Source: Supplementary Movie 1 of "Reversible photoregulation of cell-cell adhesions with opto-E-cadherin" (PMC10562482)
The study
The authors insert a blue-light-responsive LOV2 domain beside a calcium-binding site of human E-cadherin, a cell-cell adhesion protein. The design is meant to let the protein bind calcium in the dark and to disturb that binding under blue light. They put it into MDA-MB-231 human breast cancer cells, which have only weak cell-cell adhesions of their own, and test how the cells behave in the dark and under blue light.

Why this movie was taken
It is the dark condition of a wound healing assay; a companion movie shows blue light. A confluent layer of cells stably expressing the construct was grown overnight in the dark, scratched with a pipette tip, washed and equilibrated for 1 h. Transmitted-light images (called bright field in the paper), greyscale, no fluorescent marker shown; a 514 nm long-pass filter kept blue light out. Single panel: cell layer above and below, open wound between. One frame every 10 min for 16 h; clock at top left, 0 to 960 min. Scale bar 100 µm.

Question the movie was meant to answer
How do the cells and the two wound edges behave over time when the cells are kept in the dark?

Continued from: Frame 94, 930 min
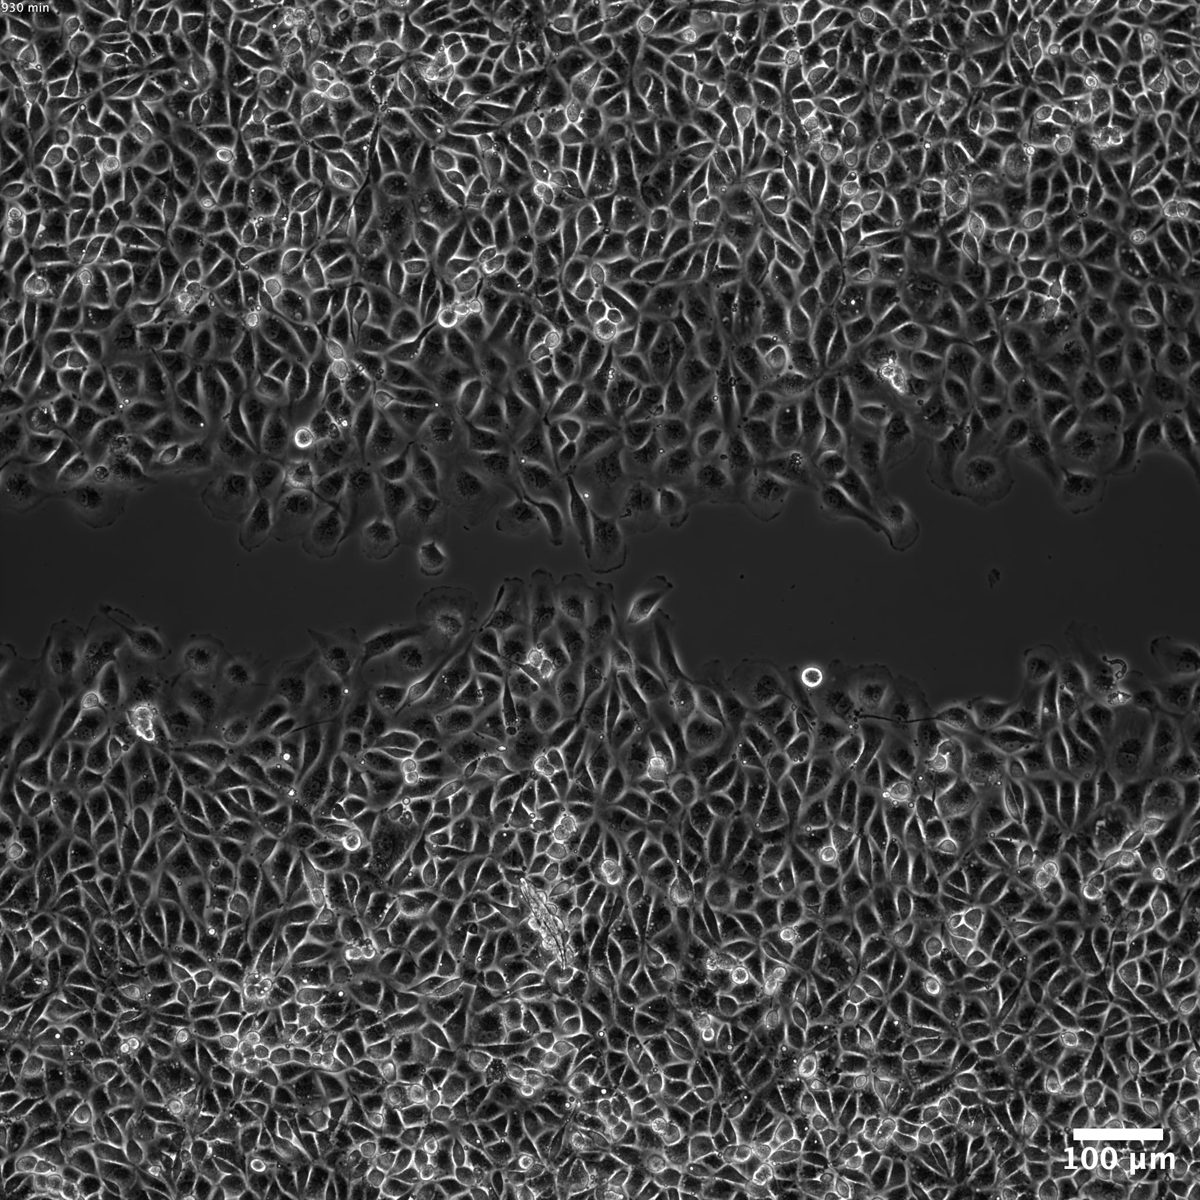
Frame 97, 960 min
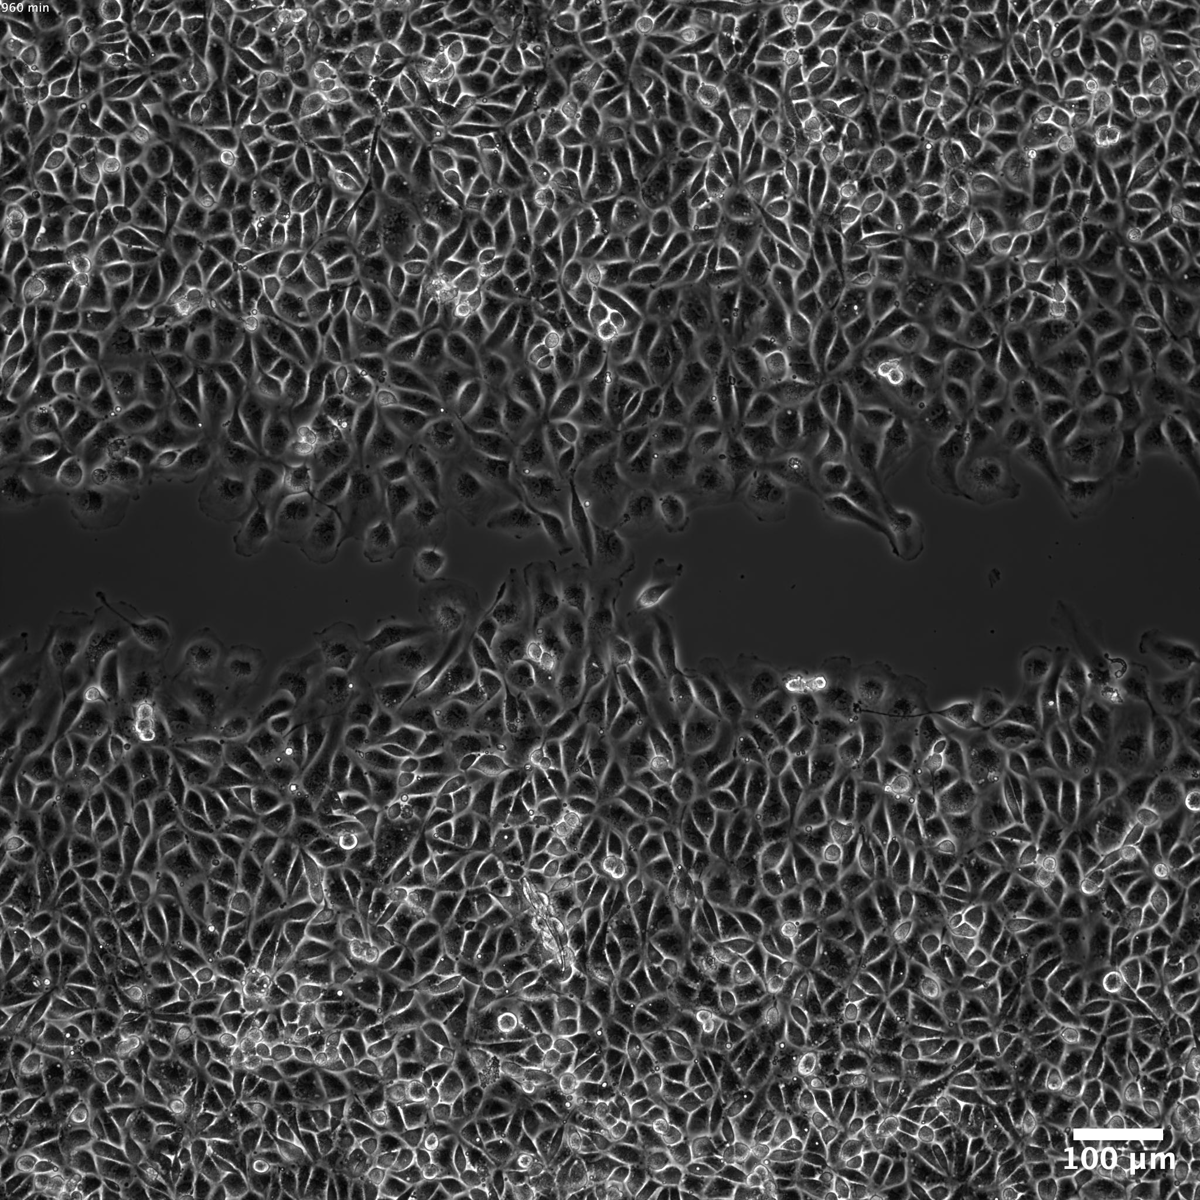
The two sheets meet for the first time: the lower bulge's apical lamellipodia advance about 10–15 µm and now appear to touch or overlap the flattened upper leader opposite. Calcium-bound cadherin could turn this contact into a junction and halt protrusion, but unlabelled cells show no junction, and half an hour is too short to see the fronts settle. Elsewhere they advance only a few µm, leaving roughly 100–220 µm open of the original 570 µm away from the bulge.

The exposed upper leader remains rounded and nearly stationary. The lamella of the cell behind it still reaches its rear, and a lower-sheet lamella now touches its front, so it has become a second point where the sheets meet rather than a dispersing cell.

The rounded lower-edge leader stretches into two lobes along the margin, supporting mitosis. Another cell just behind the upper margin elongates, blebs and then looks two-lobed, probably dividing.

Over 16 h, these cells therefore advance as connected sheets, with no single-cell escape that the frames can establish. That fits working cadherin in the dark, but attributing cohesion to calcium binding needs the blue-light comparison.

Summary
Cells engineered to carry a light-sensitive E-cadherin close the wound as two connected sheets. Leaders extend lamellipodia onto bare substrate. Followers move less with depth, which fits pulling through cadherin–catenin–actin junctions, although relief of crowding could do the same. At 0 min the gap is about 570 µm wide at mid-field and free of cells. By 110 min cells stretched along the cut begin turning into it. From about 230 to 700 min each edge advances roughly 12–15 µm per hour, averaged along the wound. Movement reaches deeper with time: the textured patch, about 200 µm or more behind the lower edge, gains 3–7 µm per interval until about 700 min and 11–12 µm per interval from 700 to 850 min. One lower leader surges and stalls repeatedly between 350 and 960 min without separating. Many edge cells and followers round, bleb, split and slowly respread, so they probably divide; a few become granular and probably die. The sheets stay continuous around them. By 960 min the sheets touch at the lower bulge, leaving roughly 100–220 µm open elsewhere.

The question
In the dark, both edges advance steadily and unevenly as cohesive fronts, with followers largely keeping their neighbours; they meet at one place by 960 min but do not close the wound fully. The movie answers the behavioural question clearly: frames at 0, 350, 620 and 770 min show continuous margins and no clear escape. By 930–960 min the fronts are looser and one upper leader lies exposed, but a follower's lamella still reaches its rear. It answers the mechanism only partly, because neither cadherin nor calcium binding is visible. In the companion blue-light movie, cells inside the layers move two to three times faster relative to one another, individual cells stand apart from the fronts, and the gap closes at least as fast. That fits weaker cohesion rather than weaker migration, but it is one field with a wider gap, looser layers and a few cells already in it at the start. Parental MDA-MB-231 cells are known to enter a scratch singly, and ordinary E-cadherin makes them move as clusters (PMC2656544).

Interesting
1. The lead passes along the lower margin. Relative to the textured patch, the foremost point shifts roughly 300 µm, from the original crest to its more compact right flank, between 350 and 960 min. Close packing may sustain advance better than loose leaders. The shift is fairly certain, its cause is not. Test with traction force microscopy and patterned wound edges.

2. The textured patch turns from about 15° to about 65° relative to the wound (0 to 960 min) with no clear change in length, so it behaves like a stiff inclusion carried by the sheet. Its rotation reports local shear or swirling rather than stretch. The rotation is clear; the cause is moderate. Test with nuclear tracking and junction laser ablation.

3. Recruitment spreads backward. Cells about 200 µm behind the margins move at most 2 µm per hour at 110–230 min but about 5–9 µm per hour after 450 min, while cells next to the margin stay near 10–13. Backward waves of coordinated migration are known in other wounded layers (PMC4109844). The trend is fairly certain; whether junction pulling or decompression carries it is not. Test by comparing this depth profile under blue light at matched density.

